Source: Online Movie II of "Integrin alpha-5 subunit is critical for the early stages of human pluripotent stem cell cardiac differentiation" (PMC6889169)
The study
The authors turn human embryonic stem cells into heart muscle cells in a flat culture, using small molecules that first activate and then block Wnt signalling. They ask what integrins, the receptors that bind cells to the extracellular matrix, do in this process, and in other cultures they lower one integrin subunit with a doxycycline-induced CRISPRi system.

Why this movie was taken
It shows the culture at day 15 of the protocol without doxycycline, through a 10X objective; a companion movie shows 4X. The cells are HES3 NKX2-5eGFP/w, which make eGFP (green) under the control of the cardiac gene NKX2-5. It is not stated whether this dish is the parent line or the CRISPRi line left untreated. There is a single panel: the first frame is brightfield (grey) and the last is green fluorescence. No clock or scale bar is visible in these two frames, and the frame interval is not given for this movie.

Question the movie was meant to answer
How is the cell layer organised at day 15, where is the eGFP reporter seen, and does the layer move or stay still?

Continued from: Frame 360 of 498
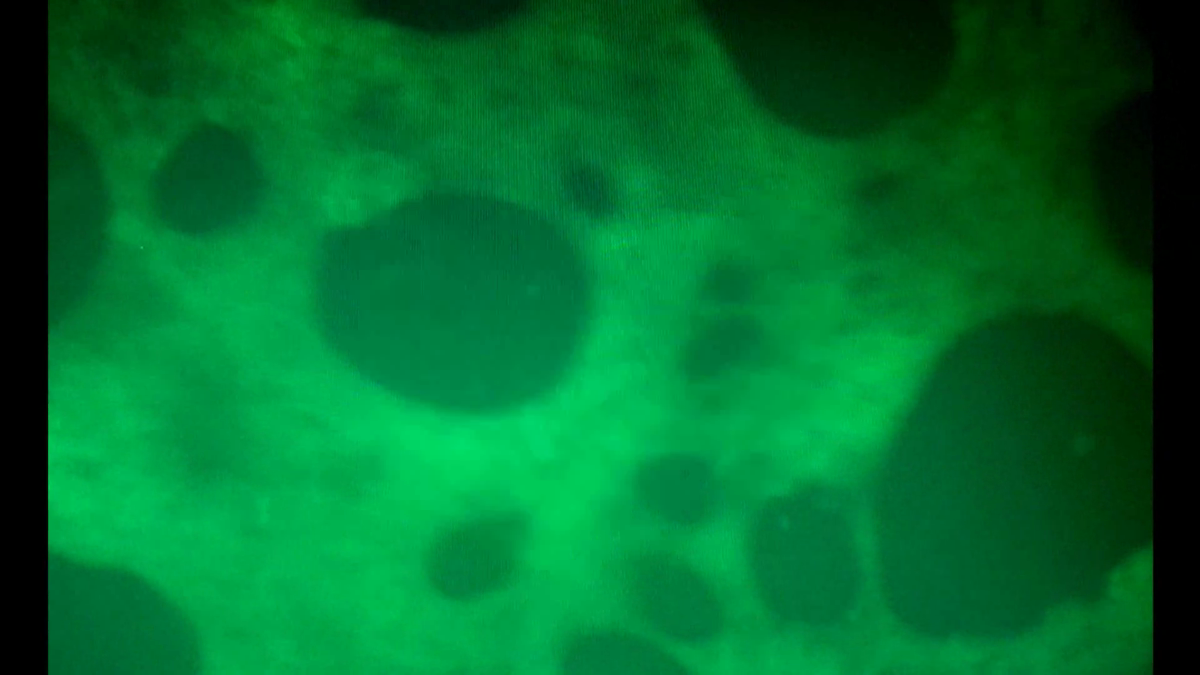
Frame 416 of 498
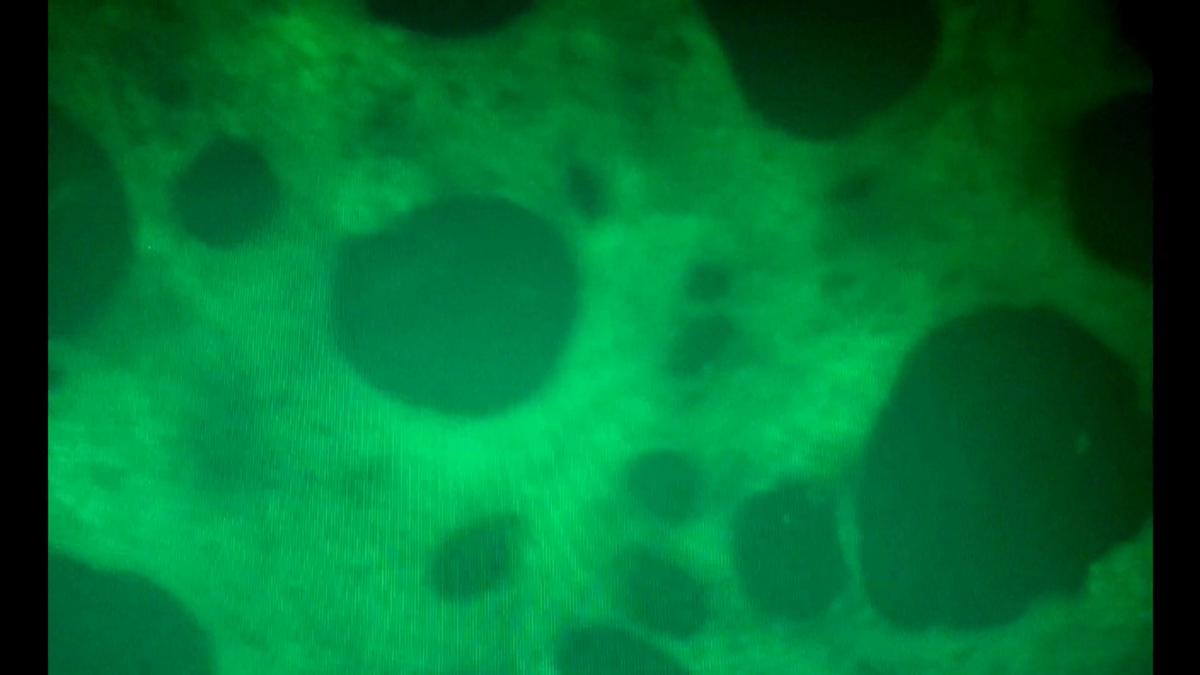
The eGFP-positive sheet goes on beating through about three pulls, and each pull crosses it in sequence. Between pulls the borders return to nearly the same places. As the latest beat starts, the tissue around the central gap is drawn away from the largest gap faster than that gap's near border follows. Now the far tissue is about half way back, but the largest gap's near border and the tissue along its upper rim are still near their furthest pull, so the central gap is about 6% narrower than at rest.

The central gap is first stretched slightly, then squeezed, and the tissue beyond it shortens by about a tenth at the peak, so cardiomyocytes around it probably contract actively rather than only being dragged. The strip between the central and largest gaps is stretched by about 3% early in the pull and is now slightly shorter than at rest. Gap-junction conduction could explain the delay across the sheet, though viscoelastic lag and recoil may contribute. Specks stay nearly still and the thin bridge stays intact, so strain remains reversible.

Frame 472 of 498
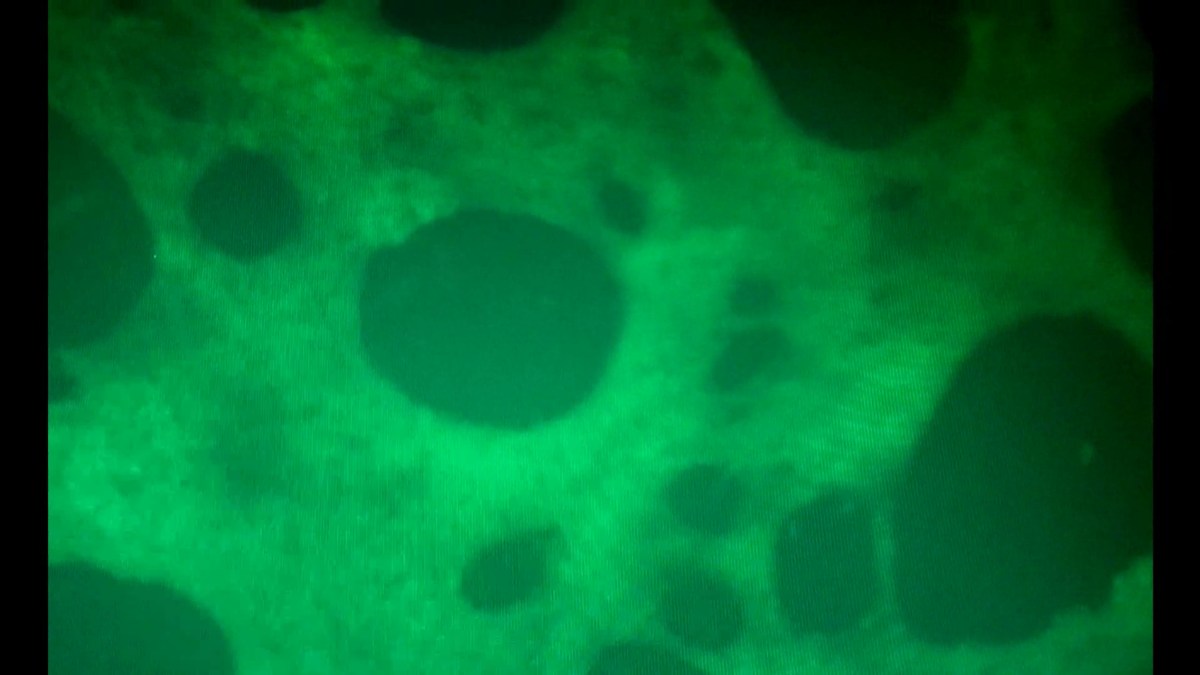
The eGFP-positive sheet completes two more beats and is caught here almost relaxed. Successive releases bring the gap borders back to almost identical places, with the central gap at the same width. Probably calcium is cleared fully between beats, and adhesions and matrix restore the same resting length without slipping. Beats come about every 24 frames, as in brightfield, so the rhythm is regular.

The order repeats. In each beat, tissue on the central gap's far side from the largest gap moves first and is back first, although it travels the least; the largest gap's near border is still slightly pulled when the far side has recovered.

The strip between these two gaps is about 3% longer than at rest early in the pull, then returns to its resting length or slightly below it as the central gap narrows. It is therefore stretched in series while the tissue around and beyond the central gap shortens first. Its own cells may contract later, but that cannot be told from recoil.

Specks in two gaps shift together slightly, probably from small camera or substrate movement, while borders travel several times further. The thin bridge remains intact.

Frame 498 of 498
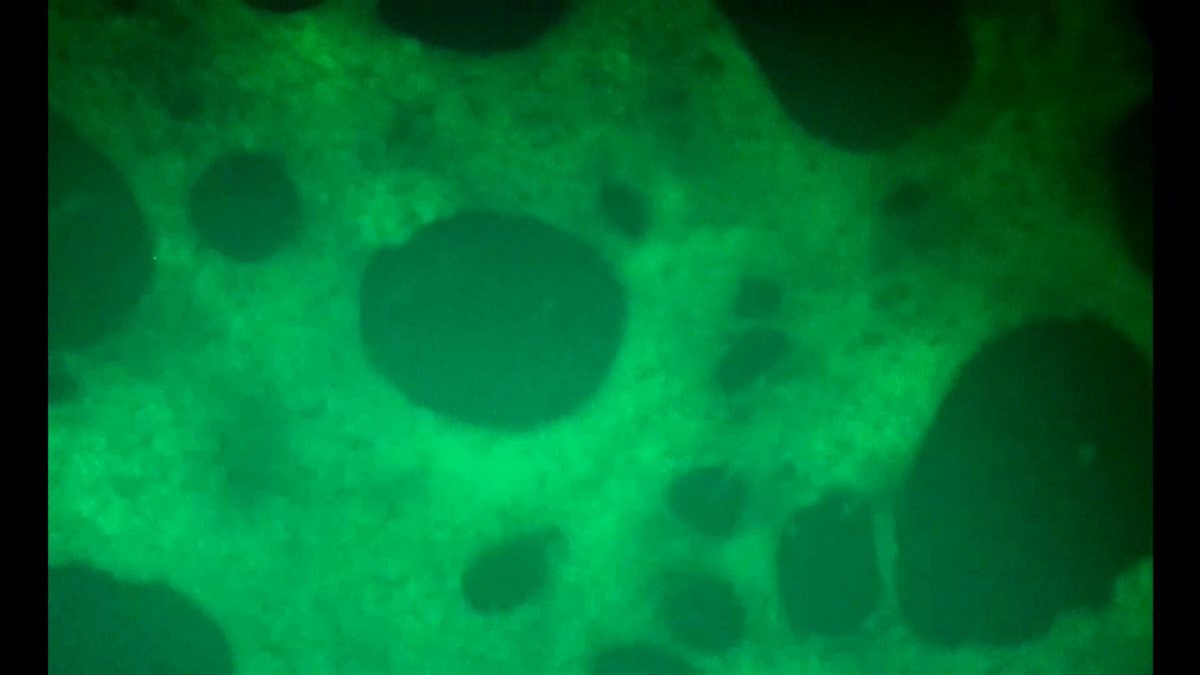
The eGFP-positive sheet completes one more beat and ends the movie relaxed. After a short rest, tissue beyond the central gap reaches its full displacement within a few frames while the largest gap's near border is still being drawn in. The far side then starts to return as that border stays pulled, so the central gap is narrowest, by about 7%, around the border's peak and early in release. The strip between them again lengthens by about 3% at first, supporting stretch by earlier-contracting neighbours. From the small gap on the far side to the largest gap, the sheet as a whole shortens by about 4%.

Both gaps recover their resting outlines to within about one percent, the largest gap's border slightly further outward, so the previous frame probably held a little residual shortening. Specks barely move and the thin bridge stays intact.

Together, the fluorescence frames show a perforated, mechanically continuous, NKX2-5-expressing sheet that beats reversibly. Probably calcium cycling drives it and adhesions plus matrix restore its length, but neither calcium nor integrins were imaged, and the movie has no knockdown comparison.

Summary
Day-15 NKX2-5-expressing cells form a connected sheet that beats regularly, about every 24 frames in both brightfield (54–241) and fluorescence (242–498), and recovers its shape each time. The sheet is pulled away from the largest gap and released. Tissue on the far side of the central gap moves and relaxes first, about three to four frames before the largest gap's near border, but travels only about half as far. The tissue between therefore shortens: the central gap narrows by about 7%, and the tissue just beyond it shortens by about a tenth. The strip between the central and largest gaps is stretched by about 3% early in each pull, then recovers. No tearing, fatigue or lasting shift appears. Probably calcium cycling drives sarcomere shortening while adhesions and matrix return the sheet to length; none of these was imaged.

Brightfield and fluorescence show the same or nearly the same field: several gaps match, and the brightfield strands match the eGFP-positive bridge. Brightfield cells occupy much of the central eGFP-dark area, and sparser ones the largest. Thus many "gaps" are holes in the eGFP-positive sheet, not empty areas. The brightening at 360 is a camera refocus, with a brief change in magnification, not new reporter.

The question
The movie answers this mostly clearly. The layer is dense and uneven, with bare strips and curved borders (54, 222). eGFP fills a broad network around rounded, eGFP-dark areas (242–498), many of which probably contain eGFP-negative cells. The layer moves: repeated, uneven, reversible strain is seen in both parts, while cells in the largest gap stay still, so stage movement cannot explain it. Beat rate cannot be given without a frame interval. The fraction of cardiomyocytes, and which cells generate force rather than being dragged, remain unresolved. This movie alone does not test integrin function. In the companion 10X movie of a doxycycline-treated culture, the brightfield layer stays still and bright eGFP is confined to patches, but that is a single field.

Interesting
1. Cells inside the largest eGFP-dark area stay still while the surrounding sheet slides past. The small inner brightfield gap opens because the sheet's rim pulls away from still cells; cells deeper in that hole seem to be partly carried along. They may be non-cardiac cells anchored below a looser cardiac sheet. In other stem-cell cardiomyocyte layers, rigid plastic gives multiphasic motion and detached sheets a simple twitch (PMC9299844), so the single smooth excursion per beat here would fit loose attachment. Moderately sure; test with two-channel tracking, then nuclear, troponin T and vimentin staining with confocal sections.

2. Pulls cross the sheet in sequence, from the far side toward the largest gap, and briefly stretch the strip between the central and largest gaps. Conduction delay, earlier-contracting neighbours or viscoelastic lag could explain this. Sure of the sequence, which repeats in every beat that could be timed, unsure of the cause; the filmed screen renews its picture only every two to three frames. Test with fast calcium or voltage imaging, strain mapping, and gap-junction or myosin inhibitors.

3. Smooth, rounded borders and a lasting thin bridge suggest resting tension, perhaps carried by actin and fibronectin. Moderately sure; cut the bridge with a laser, add blebbistatin, and stain actin, fibronectin and integrin β1.

